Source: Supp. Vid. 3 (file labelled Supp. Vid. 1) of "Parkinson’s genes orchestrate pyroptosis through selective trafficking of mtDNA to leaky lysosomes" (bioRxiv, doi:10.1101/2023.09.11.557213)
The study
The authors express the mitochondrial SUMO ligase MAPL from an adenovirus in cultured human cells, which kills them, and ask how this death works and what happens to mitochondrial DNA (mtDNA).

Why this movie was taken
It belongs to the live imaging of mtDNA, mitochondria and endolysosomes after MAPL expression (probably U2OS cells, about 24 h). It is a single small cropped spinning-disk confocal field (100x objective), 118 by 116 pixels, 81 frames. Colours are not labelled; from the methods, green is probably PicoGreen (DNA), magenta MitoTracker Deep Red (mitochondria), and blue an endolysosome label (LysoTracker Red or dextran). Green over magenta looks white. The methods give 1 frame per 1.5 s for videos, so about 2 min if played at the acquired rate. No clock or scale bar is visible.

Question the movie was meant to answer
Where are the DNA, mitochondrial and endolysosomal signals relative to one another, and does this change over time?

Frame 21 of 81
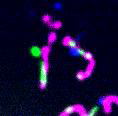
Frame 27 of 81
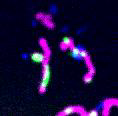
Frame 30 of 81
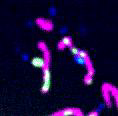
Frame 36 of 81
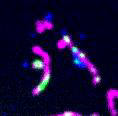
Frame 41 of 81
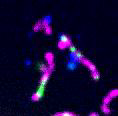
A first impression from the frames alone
An endolysosome gains a DNA-channel focus while resting on a nucleoid, then carries the focus along. Seen: the endolysosome is clear of DNA signal around frame 21 and settles over the second spot by frames 23-26. At frame 27 the spot widens on the endolysosome's side. From about frames 28-30 a small focus sits in the endolysosome, clear of MitoTracker, and travels with it. By frames 39-41 it has become a diffuse signal. The tubule keeps its spots. Inference: a small piece of a nucleoid, or one newly replicated copy, may have been handed over at the contact while the parent nucleoid stayed. This would be partial removal without engulfing the mitochondrion. Handing damaged nucleoids to endosomes is known in other cells, but the membrane crossing is not resolved here.

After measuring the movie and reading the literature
Lysosome gains DNA spot beside a mitochondrial nucleoid
In one event, a DNA-dye spot really does appear in a lysosome pressed against a mitochondrion, but it is the event the authors themselves published, and the neighbouring mitochondrial DNA spots lose too little signal to have supplied it at constant brightness, so where the spot came from remains open.

Mitochondria keep their DNA in compact nucleoids. In this one MAPL-expressing field, a dextran-labelled lysosome comes to lie against a thin mitochondrial tubule bearing several of them, and a DNA-dye focus then appears in the lysosome, outside the MitoTracker signal. The first reader saw this correctly: 1 event, in 1 of 3 movies. The focus emerges at frame 27, is separate from frame 28 with an integral of 4.9-6.3 thousand grey units through frame 36, and is weaker and more diffuse from frame 38. It is not simple bleed-through: 42 of 56 bright lysosome detections have almost no green.

What cannot be tested must come first. One plane, clipped contrast and optical merging at frames 28-48 leave the origin of the focus unproven. The handover proposed, however, does not fit the measurements. The second nucleoid falls by 6%, as its neighbours do (8% and 6%), while the focus amounts to about 70% of it. Group green steps from 24.2 to 29.3 in one frame. Simulated losses from that nucleoid of 10% or more were recovered, so direct transfer at constant brightness would have shown. A small piece that brightens greatly on release is not excluded.

More than one lysosome is involved. Blue lies on both sides of the tubule at frame 27, and two bodies part at frames 49-51. The first lysosome, alone in frames 1-14, has background green in 13 of 13 measured frames and dextran content about 10.6; the later complex reaches about 23. I therefore prefer, at about 40%, a second lysosome already carrying DNA that came into focus. Three results speak against this: most of the dextran rise follows the focus, at frames 32-38; sudden appearance is uncommon (9 of 137 detections); and DNA-positive lysosomes are rare in this movie. Uptake of DNA not visible beforehand, about 25%, remains a serious rival. Nor does the departing body keep a lasting signal: it is at background by frame 51, by loss or defocus.

The event is already published. Fig 3G shows it at times matching frames 14, 18, 28, 43 and 49, described as recruitment of an endolysosome to a site of mtDNA efflux with immediate sequestration of an MDV. The journal version repeats the claim. Piecemeal, organelle-sparing removal of mtDNA or inner membrane is reported elsewhere. The other two movies hold no second example.

What remains is a caution at n = 1: the lysosome's gain is unmatched by loss from any visible nucleoid, and the figure's arrow follows one lysosome where two are present. Fast z-stacks with TFAM and photoactivatable lysosome labels would decide it.

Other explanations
(a) Uptake at this contact of DNA not visible before, such as an MDV or herniated DNA from out of plane, about 25%: fits the unmatched gain, the DNA-free history of the first lysosome and the authors' reading; against: no exit is seen, and a second lysosome is present.
(b) A small piece of N2 is handed over and its dye brightens on unpacking, about 20%: a loss of about 6% cannot be excluded; against: N1 and N3 fall as much, and roughly tenfold brightening is needed. Untested.
(c) Direct handover of part of N2, or of one of two copies, at constant brightness, about 10%: the loss should have been large and was not seen; unknown display gamma and clipping weaken but do not remove this.
(d) Bleed-through, channel delay or splice, about 5%: most blue bodies lack green, and the step is inside one channel.
The later diffuse phase may be dispersal or defocus: the spot is compact again at frame 49 (peak 103 against 50 at frame 46).

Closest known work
Nearest: PMC12527936 (opened, passages), the journal version: Fig 4e and Video 3 describe lysosome recruitment, removal of mtDNA into the lysosome and departure with DNA; probably this same movie (inference, figure not viewed). Left as new: only the caution that in this one event the gain is not matched by any visible nucleoid's loss and more than one lysosome is present.
PMC7616637 (opened, passages): lysosomes engulf herniating inner membrane, some with mtDNA, sparing the organelle; different markers and trigger.
PMC11970507 (opened, passages): piecemeal mtDNA removal with direct transfer to a recycling organelle by CLEM, under replication stress.
PMC9640553 (opened, passages): SAMM50/ATAD3/VPS35 transfer of nucleoids to endosomes; damaged mtDNA, reported independent of MAPL.
PMC11026068 (could not be opened): endosomal nucleoid disposal, known from citations only.

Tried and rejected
Focus already superposed on N2 in frames 20-26: rejected; N2 fits near 8.6 then and 14.45 only when they overlap. Saturation hiding N2's loss: simulated losses of 10% or more recovered. General focus or brightness step at frame 27: N1, N3, the left-hand DNA signal and total MitoTracker show no comparable step. Bleed-through: rejected. First lysosome visibly preloaded: rejected, green 4-11 in 13 of 13 frames. Four-spot fit at frame 27: unreliable split (5.29 and 8.75), not used. Faint green haze at frames 21-22 (excess 0.6, about 10% of the later focus): too weak and too near N2 to interpret. Visible blue-area jump at frame 27 (47 to 126 px): not used as proof, because blue is hidden over magenta at frames 25-26.

